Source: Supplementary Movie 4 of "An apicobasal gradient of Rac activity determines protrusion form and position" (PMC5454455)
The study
The authors image the epithelium of the notum (dorsal thorax) in living Drosophila pupae and use tools that sense or change the activity of the small GTPase Rac, to ask how Rac relates to the actin-based protrusions of epithelial cells.

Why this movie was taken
It is one of the photoactivation experiments. A clone made by MARCM with Pannier-Gal4 expresses mCherry-tagged PA-RacQ61L, a constitutively active Rac1 held blocked by a LOV domain until blue light releases it. The cell shown has delaminated, that is, left the epithelial sheet. Single panel, greyscale; the white signal is the mCherry-tagged construct and shows the cell's outline. Each frame is a projection of several z-planes, taken every 2 min; 11 frames. The first frame is before photoactivation; after each z-stack, 458 nm laser light is applied at a single z-plane. The illuminated region is not marked. Scale bar 10 µm.

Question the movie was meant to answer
Does activating Rac with light alter the shape and edge of a delaminated cell, and if so, how, where and how soon?

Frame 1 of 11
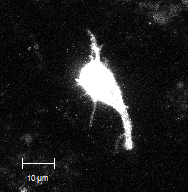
This epithelial cell has left the sheet of the notum and, without neighbours or junctions to hold it in a polygon, has taken on an elongated, almost mesenchymal form. Inside a sheet, cells are held by adherens junctions and polarity cues, and their actin protrusions are mostly confined to basal and lateral surfaces. Rac, when GTP-bound, normally drives such protrusions by recruiting the WAVE complex, which activates Arp2/3 to build branched actin. Here the cell carries Rac1-Q61L, which cannot readily hydrolyse GTP, but its effector-binding surface is capped by the LOV domain. Blue light unfolds the LOV domain's Jα helix and exposes Rac, so the experiment asks whether sudden Rac activity is enough to remodel the cell's edge.

Before illumination, the cell is already polarised and protrusive: a body about 18 µm long and 9 µm wide tapers into a thick process of over 10 µm at one end (the thick pole), a thinner, ragged, branched one extends from the other (the ragged pole), and a fine filopodium-like thread of about 8 µm leaves its flank. Between them the edge is fairly smooth, with small spikes and no broad lamella. These extensions probably reflect endogenous Rac and Cdc42 activity, perhaps with some dark-state leak. The mCherry reports where the construct is, not whether it is active, and the body is saturated, so outline is the readout.

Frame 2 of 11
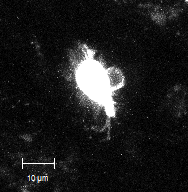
Within the first 2 min after the light pulse, the cell gives up its long, narrow processes and begins making broad, thin protrusions, as expected if uncaged Rac1-Q61L is driving WAVE and Arp2/3 to build branched actin. From the formerly smooth flank it has pushed out a rounded lobe about 6 µm across, with a dim interior and a bright rim. This is probably a thin lamella whose edge is folding up into a ruffle, although a pressure-driven bleb could look similar in one projection. Fainter veils now fringe the opposite flank, and a delicate curved edge spans the space beside the thick process.

Meanwhile that process has shortened, leaving a stub with a thin strand beyond it, the opposite process is shorter and more splayed, and the flank filopodium is gone. New Rac activity around the edge may be overriding the old polarity and competing for actin, but retraction could also be a stress response to light; no unlit control is shown.

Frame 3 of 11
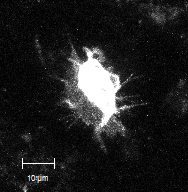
By about 4 min, the cell is spreading thin protrusions around much of its edge, as expected if active Rac1 is no longer confined to the old poles. It gains about four times as much area as it loses in this interval. The veils along the flank opposite the earlier lobe have filled out into a sheet about 6 to 8 µm wide, widest toward the thick pole. Its even, dim signal with ribs and spikes at the margin suggests a lamella of branched actin with embedded bundles. A smaller fan has opened beside the thick process.

On the other flank, the rounded lobe has shrunk to a low, bright-rimmed fold. Such quick turnover suits a ruffle folding back, though a bleb can retract as fast. Several straight threads, 5 to 10 µm long, now radiate from this side, one from the fold itself. They are probably filopodia built from the Arp2/3 network or with Cdc42 and formins, but retraction fibres are possible. The loss of thin processes I noted at 2 min was therefore temporary: the cell now makes sheets and threads together.

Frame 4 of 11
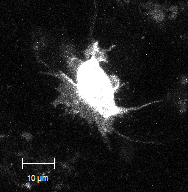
The cell is shifting its flank sheet rather than enlarging it, and it replaces most threads elsewhere, so active Rac1 seems to sustain rapid remodelling of the edge rather than uniform spreading. Over this interval it gains and loses nearly equal areas. The middle of the flank lamella has advanced 1 to 3 µm, to about 8 µm from the body, while its part nearest the thick pole has drawn back by about 2 to 3 µm. The margin bows inward between spikes and a thick rib that continues as a thread, probably bundled actin supporting a branched network. The old thick process has lost its dense core and become a thin fan, so that end of the body is blunter; its cytoplasm has probably drawn back into the body.

On the opposite flank, one thread has grown about 5 µm while its base stayed put, which favours a growing filopodium over the retraction fibre I considered. Its neighbours have shortened or vanished. New long threads extend from both poles, and the ragged pole has spread into a spiky veil. The bright-rimmed fold has persisted, making a short-lived bleb less likely.

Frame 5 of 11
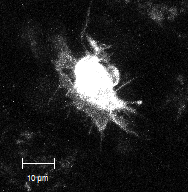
The cell keeps its total protrusive activity high but moves it along the edge, so the flank lamella proves unstable. Its middle has pulled back from about 8 to 3 or 4 µm and its thick rib is gone, while a mottled veil has spread about 7 µm out next to it, toward the ragged pole. With Rac1-Q61L active, Arp2/3 assembly probably continues, but local limits on actin, adhesion or membrane decide where a sheet lasts. A thin thread now runs from the receded margin toward the lost sheet's edge, plausibly a retraction fibre. At the ragged pole itself, the spiky veil has narrowed around a short, bright rod.

At the thick pole, the thin fan left by the old process has given way to two pointed fans edged by bright ribs. The long thread on the flank beside it has shortened by about 7 µm in 2 min and ends in a bright bulb, probably membrane and cytoplasm gathered during retraction. The same flank's fold, nearer the ragged pole, has enlarged to about 6 µm with a thick rim, strengthening the case for a recurring ruffle.

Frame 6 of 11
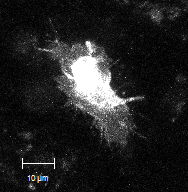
By about 10 min, the cell has shifted from scattered fans and threads to broad, nearly continuous lamellae, the kind of spreading expected when Rac-driven branched actin assembly dominates. At the thick pole, the two pointed fans have been replaced by one sheet about 10 µm wide, reaching roughly 12 µm from the dense body. The gap between them has filled, probably by Arp2/3 networks growing out between the ribs. At the ragged pole, a thin veil now wraps the end of the cell and meets the flank's fold, which has flattened by about 2 µm. The fold may be a ruffle settling into the sheet.

The bright body has narrowed at the ragged end, consistent with cytoplasm and membrane moving into the sheets, although cell volume cannot be read here. Stiffer extensions persist alongside: near the thick pole the bulb-tipped thread has given way to a straight spike about 7 µm long, the bright rod still stands at the ragged pole, and new threads project from the veil's corner there, while the long thread of that pole is gone from its place. Rather than only shifting along the edge, protrusion has gained area overall.

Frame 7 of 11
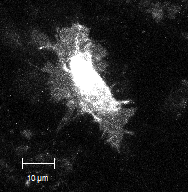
The cell is now pushing its lamellae hardest at the ragged pole and along the neighbouring flank, so by about 12 min protrusion is still gaining ground rather than saturating: this interval brings the largest gain so far, about twice the area lost. The polar veil has advanced roughly 6 µm into a broad, scalloped sheet, and the flank lamella that had withdrawn at 8 min has spread again to about 8 µm. This recovery suggests that the earlier retreat was a local collapse, and that active Rac1 can restart Arp2/3 assembly at the same edge. The stubby rod at that pole is gone; a thin, wavy rib now runs inside the sheet, probably a bundle or membrane fold engulfed by the advancing edge.

On the opposite flank, the fold has disappeared, leaving the dense body narrower and straight-sided, probably as its material redistributes into the sheets. At the thick pole, the lamella has tapered to a point without losing reach, as one side drew in to a bright margin, and the straight spike has shortened, so retraction continues alongside growth.

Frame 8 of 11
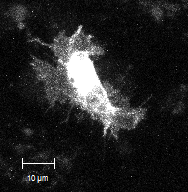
By about 14 min, the cell is redirecting its protrusion again and no longer gains area overall: the veil at the ragged pole, which led the advance at 12 min, has lost about 3 µm between its ribs, while the neighbouring flank lamella has pushed about 4 µm further out to a ragged tip. Where the polar sheet drew back, a thick spike about 5 µm long now reaches past the edge. If it is the rib I saw inside the sheet, an actin bundle fits better than a membrane fold, since bundles can outlast the branched network around them.

At the thick pole, the pointed tip has retracted about 4 µm and the sheet has swung sideways by about 3 µm, with a bright rim that suggests ruffling. A new veil fills the corner where the straight spike stood. The densest part of the body has shortened from about 17 to 14 µm, toward the ragged pole, leaving the thick end dimmer and mottled, probably because it is flattening. Continuing Rac1 activity seems to keep the edge restless without selecting one stable front.

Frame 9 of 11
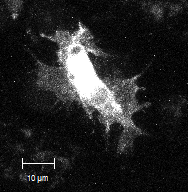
By about 16 min, the cell has moved its strongest protrusion to the flank that carried the fold earlier and was nearly bare at 12 min, now in its half toward the thick pole, showing that under continuing Rac1 activation this edge can be used again. The faint corner veil has become a lamella about 7 µm wide, whose margin bows inward between three spikes. As in the earlier flank sheet, this suggests branched actin held up by stiffer bundles. At the thick pole, the bright-rimmed sheet has collapsed and split into a short pointed process and a thin fan about 9 µm long.

The opposite flank lamella has lost several micrometres from its trailing margin and ragged tip, leaving a fine strand, probably a retraction fibre. At the ragged pole, a veil has refilled beside the spike, supporting its reading as a persistent bundle. Denser material has also extended about 4 µm from the body into the base of that veil, closing around a dim hollow 2.5 to 3 µm wide. The hollow is possibly a vacuole or a macropinosome enclosed by folding membrane, or just a gap beneath a fold.

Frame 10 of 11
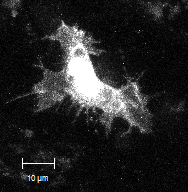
By about 18 min, the cell is bending as well as remodelling its edge. The recently spread flank has lost its lamella next to the body, leaving a smooth concave margin, while the sheet's outer part has merged with the process at the thick pole into one lamella extending sideways. A bright rib runs through it, probably bundled actin or a fold. The 9 µm fan at that pole has collapsed to a short branched thread. The thicker region around the body has become about 2 µm broader and bends toward the sideways lamella, while its densest core keeps its size. Traction from the lamella or cortical contraction could bend the cell, but neither is reported here.

The opposite lamella has retracted on one side and advanced several micrometres on the other. It now carries a thread about 9 µm long where no sheet stood 2 min ago, favouring a fast filopodium; shorter ones fringe the body beside it. At the ragged pole, sheet has filled around the spike, which no longer stands out. The hollow persists, making a vacuole or macropinosome likelier than a transient fold.

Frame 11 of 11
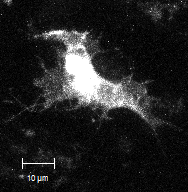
By about 20 min, the cell is drawing its sheets in between anchored corners, so retraction now outweighs protrusion, with the largest area loss of the series. The lamella at the thick pole has lost its internal rib and one side, leaving a smooth, bright-rimmed arc that runs into a tapering arm with strands nearly 10 µm long. The flank lamella opposite has thinned and also gained a concave margin with fine strands beside it. Arcs like these suggest cortical actomyosin pulling between adhesions, with some strands probably retraction fibres, but neither myosin nor adhesions are labelled. At the ragged pole, the sheet has drawn back about 3 µm and its margin has condensed into a bright band about 9 µm long that sweeps sideways, probably a ruffle or folded sheet. The hollow beneath has lasted 4 min, still fitting a vacuole.

Overall, the edge changed within 2 min of light, at both poles and both flanks, and kept remodelling. This fits Rac activation driving the change, although without an unlit control, spontaneous motility and light stress remain possible.

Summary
In this delaminated notum epithelial cell, blue light should free Rac1-Q61L from its LOV cap. Known downstream steps are WAVE and Arp2/3 activation and branched actin assembly. Before light, the cell was elongated, with a thick process at one pole, a ragged one at the other, one flank filopodium and no broad lamella. By 2 min the processes had shortened and a bright-rimmed lobe had appeared on a flank. From 4 to 6 min a ribbed lamella up to about 8 µm wide formed on the opposite flank and shifted along it, while threads grew and vanished elsewhere. It partly collapsed at 8 min, but by 10–12 min lamellae wrapped most of the cell, first a sheet at the thick pole reaching about 12 µm, then one at the ragged pole. The cell's projected area nearly doubled by 12 min (about 330 to 630 µm²), then stayed near that level as sheets advanced, split and withdrew at different sites. The dense body narrowed by 12 min and shortened by 14 min. By 20 min retraction outweighed protrusion, and concave, bright-rimmed margins ran between pointed arms, possibly under actomyosin tension. The edge never settled on one front.

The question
The movie answers this partly. The cell changes shape and edge clearly: narrow processes (frame 1) give way to lobes and veils within the first 2-min interval (frame 2), then ribbed lamellae and filopodium-like threads (frames 3–4) and broad sheets (frames 6–7). Both poles and both flanks take part, and remodelling continues to frame 11. The timing fits Rac activation. Causation is less certain, because there is only one frame before light, no unlit or light-insensitive control, and no report of Rac activity. Edge turnover alone is not diagnostic: the paper's unlit wild-type cell (Movie 3, inside the sheet) also remodels threads and small fans over about 2 min, and notum filopodia last about 500 s on average (PMC3104346). The stronger evidence is the new, widespread lamellae and the gain in area. The response also seems to depend on the starting state: in companion movies, lit cells with a lamellipodium already present lost it and grew long filopodia (Movies 5 and 6). The illuminated region is unmarked, so whether protrusions form where Rac is activated cannot be judged, and 2-min sampling hides the true onset.

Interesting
A hollow 2.5 to 3 µm wide is enclosed by dense material near the ragged pole by 16 min and is still there at 20 min. It could be a macropinosome formed by ruffle closure: in macrophages, photoactivated Rac1 builds macropinocytic cups, and some close after the light is removed (PMC8203412), so closure between pulses is conceivable here. Confidence is low to moderate; fluid-phase dextran uptake and single z-planes would test it.

Individual sheets often collapse within 2–4 min, and the same edge can protrude again, although Q61L should stay active while uncaged. Local limits in actin, membrane or adhesion, or antagonism by Rho, could explain this, as could Rac re-caging between light pulses, since PA-Rac1 activation is reversible and lamellipodia retract when the light stops (PMC4029798). Confidence that turnover occurs is high, but low for its cause; faster imaging with Rac and Rho sensors and varied pulse intervals would help.

Smooth concave arcs become prominent at 18–20 min, perhaps a delayed contractile response. Similar arcs appear between protrusions of the unlit wild-type cell in Movie 3, so they need not be caused by Rac. Confidence is low to moderate; a myosin II reporter, Rok inhibition and laser cutting of an arc would test it.

